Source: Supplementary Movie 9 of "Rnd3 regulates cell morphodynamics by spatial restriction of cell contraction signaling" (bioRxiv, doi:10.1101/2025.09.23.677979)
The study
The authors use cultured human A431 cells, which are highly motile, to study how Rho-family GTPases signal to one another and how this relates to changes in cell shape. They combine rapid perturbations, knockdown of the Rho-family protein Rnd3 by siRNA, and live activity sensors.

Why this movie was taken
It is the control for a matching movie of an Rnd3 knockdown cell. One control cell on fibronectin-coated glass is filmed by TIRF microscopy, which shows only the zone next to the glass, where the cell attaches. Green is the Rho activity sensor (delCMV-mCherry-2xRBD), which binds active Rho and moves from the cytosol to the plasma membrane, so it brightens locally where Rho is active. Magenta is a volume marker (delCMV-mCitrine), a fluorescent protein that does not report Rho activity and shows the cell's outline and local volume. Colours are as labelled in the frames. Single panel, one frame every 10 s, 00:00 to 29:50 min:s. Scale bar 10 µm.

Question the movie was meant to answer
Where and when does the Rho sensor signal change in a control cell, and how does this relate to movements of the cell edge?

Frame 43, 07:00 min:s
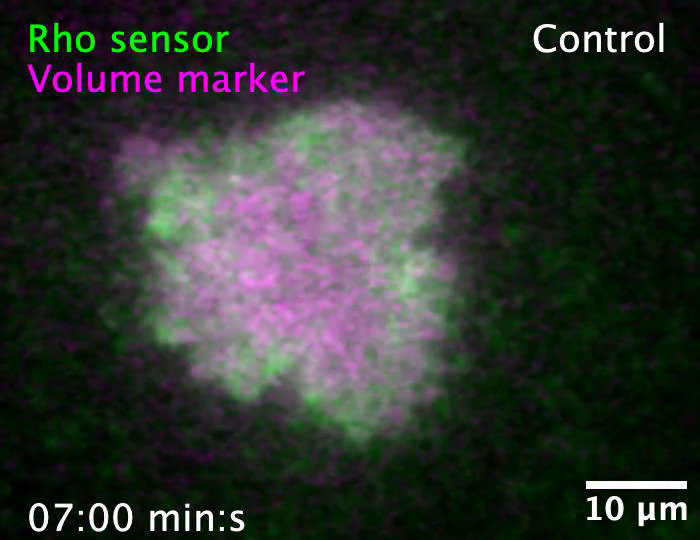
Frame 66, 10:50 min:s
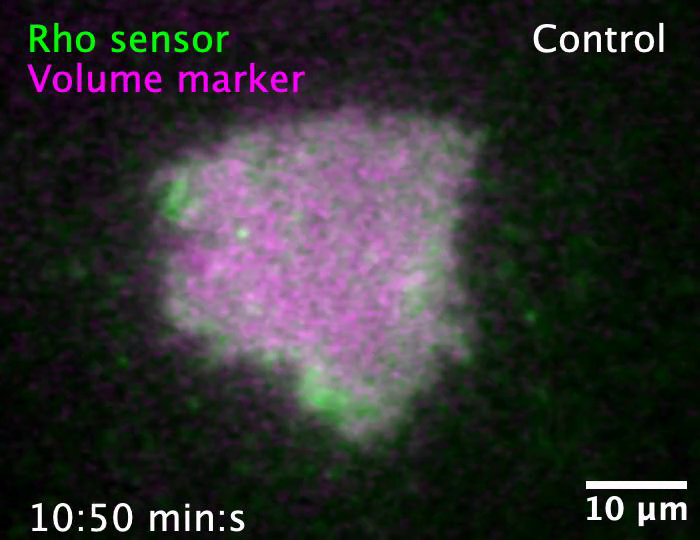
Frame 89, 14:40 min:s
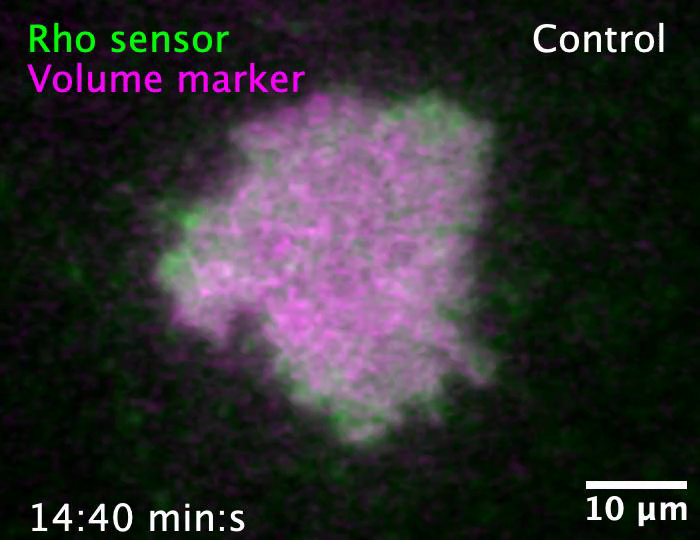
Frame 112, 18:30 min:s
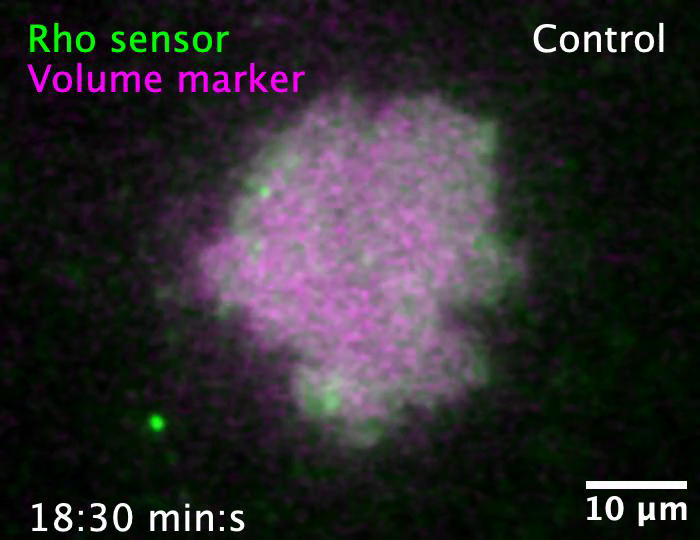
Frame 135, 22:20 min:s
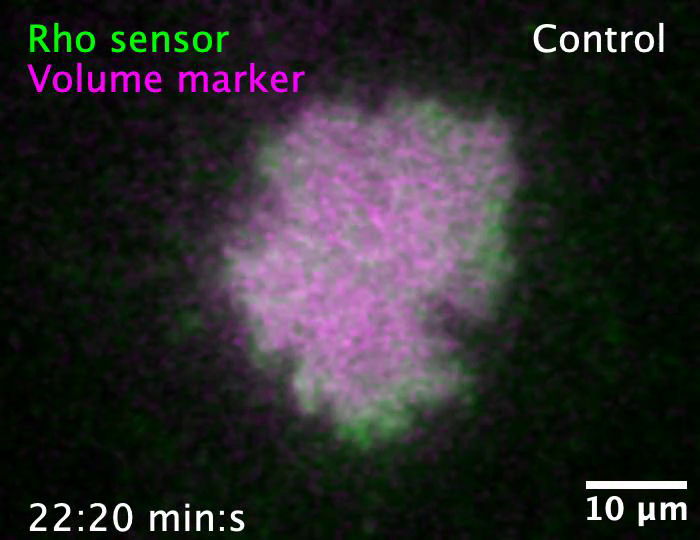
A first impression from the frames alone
Lobe tip holds its position while Rho is high for minutes and withdraws only as the Rho signal falls. Frames show: the tip is Rho-bright at 13:30, 14:20, 15:20, 16:10 and still at 17:00, with little displacement. By 17:50 the sensor has dropped and the lobe has shortened to a volume-rich stub. The notes read this as contraction building against adhesions. The opposite reading fits as well: sustained Rho may strengthen or maintain the lobe's adhesions, and loss of Rho may release it. Established knowledge: Rho/ROCK/formin activity both contracts and matures focal adhesions. Inference: the falling phase of Rho may trigger movement here. That would partly explain the weak Rho-velocity correlation and Rho leading by tens of seconds over the whole edge.

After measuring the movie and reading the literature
Rho-bright lobe tip holds still, then withdraws
In one lobe of one control cell, a Rho-bright tip held its place for about four minutes and then withdrew within about a minute, with the Rho signal fading at the same time rather than demonstrably before it.

First, what could not be tested: nothing in these movies labels adhesions, myosin or traction, and Rho was not switched off. Cause stays open. The event is one lobe in one control cell.

It is real. From 13:10 to 17:10 the tip stayed within about 1 um while its sensor signal matched that of the much thicker cell core although the volume marker was only about half of core. Then the sensor edge moved 3.6 um in 40 s, and sensor per volume fell from about 1.7 to 0.84.

The word 'only' fails. Rho pulsed (peaks at frames 82, 93, 98), and 3 of 3 earlier dips brought no release; in the first the tip even advanced. Those dips were partial, so a lower release threshold is not excluded. The lobe was also narrowing all the while, 15.8 to 9.0 um wide. At release, the volume edge left its range at frame 104 or 105, raw Rho at 104 and Rho per volume at 106 in all 9 settings; the volume marker dropped in the same spot. At 10 s per frame this is concurrent, and part of the sensor loss may be membrane leaving the TIRF zone.

A knockdown lobe in movie 10 also held and withdrew; its volume edge left range at frames 65-66 and Rho at 68, though Rho had already halved by 65. A census of holds followed by release in three movies found Rho-high holds in 20 of 78. Rho fell before the edge in 10 of the 20, together in 3, later or never in 7. That half-and-half result favours no fixed order. Rho-high holds released no less often than Rho-low ones (12 of 263 against 15 of 535), contrary to a holding role. Rho falls were not followed by excess retraction in movies 9 and 10; in movie 8 they were, but rises more so.

I favour the ordinary reading, a stuck tip that lets go under Rho-associated contraction, at about 0.55. It has its own failed test: the rate of area loss did not track tip Rho (Spearman 0.11, p 0.64), so passive pulling by the moving cell remains possible.

The source plots this very event: the Fig. 6b kymograph passes through the lobe and marks the step as retraction; the text speaks of Rho at retractions and pauses, and Fig. 7 of delayed myosin feedback on Rho. Rho rising before and declining during retraction is published (PMC11378911). Only the individual held, pulsing lobe is left as new, and release by Rho loss is unsupported.

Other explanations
1. Loss of Rho releases a Rho-maintained adhesion (first reader). FOR: hold and Rho end within 10-20 s; Rho fell before the edge in 10 of 20 census releases; earlier dips were only partial. AGAINST: same frame, later or never in 10 of 20; no excess retraction after falls in movies 9 and 10; Rho-high holds release as often or more; the volume edge leads in the movie 10 lobe. Probability about 0.12.
2. TIRF/geometry: membrane leaves the evanescent field and takes the sensor with it. FOR: both channels fall together at f104-105 in a fixed ROI. AGAINST as full account: sensor/volume falls from about 2 to 0.9 while co-moving volume rises; thin tips do inflate that ratio. Probability about 0.18 as main cause.
3. Passive pulling by the cell body moving right, Rho pulses incidental. FOR: the cell shifts right; area loss is steady and unrelated to tip Rho. AGAINST: repeated Rho peaks at this tip before release. Probability about 0.15.

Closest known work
Nearest: PMC11378911 (opened passages; endothelial cells): Rho rises before retraction onset, peaks about 2 min after it and is inactivated before the retraction is completed; myosin follows and feeds back. Same: Rho high before, falling during movement. Differs: averaged protrusion-retraction turns, not a narrow lobe held for minutes; Rho there outlasts onset. What is left as new: only the individual lobe, with pulses on a held tip.
PMC7380942 (opened passages): high RhoA at the rear, RhoA spikes at tail retraction, ROCK-inhibited cells cannot retract the tail. Same: Rho-high rear before withdrawal; argues against loss of Rho as release. Differs: whole polarised cells.
PMC4766498 (opened passages): RhoA returns during stalling and stays ON in retraction. Differs: drug/PDGF-induced, Rho does not end at onset.
PMC10724141 (opened passages; same group, A431): Rho correlates with retraction without significant delay; whole-edge averages.
PMC8942371 (opened passages; HT1080): high RhoA-GTP precedes retractions.

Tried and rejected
Whole-edge cross-correlation: weak, and ratio terms are contaminated because volume helps define the edge (volume-derivative correlation -0.3 to -0.6). Threshold onset/offset averages: no sharp lock; mean velocity was most negative 2-3 min after offsets in movie 9 (-0.37 um/min) and around long offsets in movie 10 (-0.68 before, -0.56 after), which leans toward the reader but is few events (13-16 long ones). Retraction-aligned profiles: movie 9 Rho 0.73 -> 0.62 before onset, but volume falls alike (0.67 -> 0.58). Fall/rise test does find the lobe itself (f102-103, -3.2 to -3.6 um). My first area figure (78 -> 58 um2) used a box cutting the lobe and began at a local maximum; replaced by a check. My first statement that movie 10 Rho fell a minute before movement was corrected by a check: the volume edge leaves its range first. Area-loss rate against Rho came out null, against my own contraction reading. Limits: sectors are not independent, one cell per movie, census has no chance level for order, movie 10 segmentation clips near labels, movie 8 lacks a volume marker and its scale is assumed.

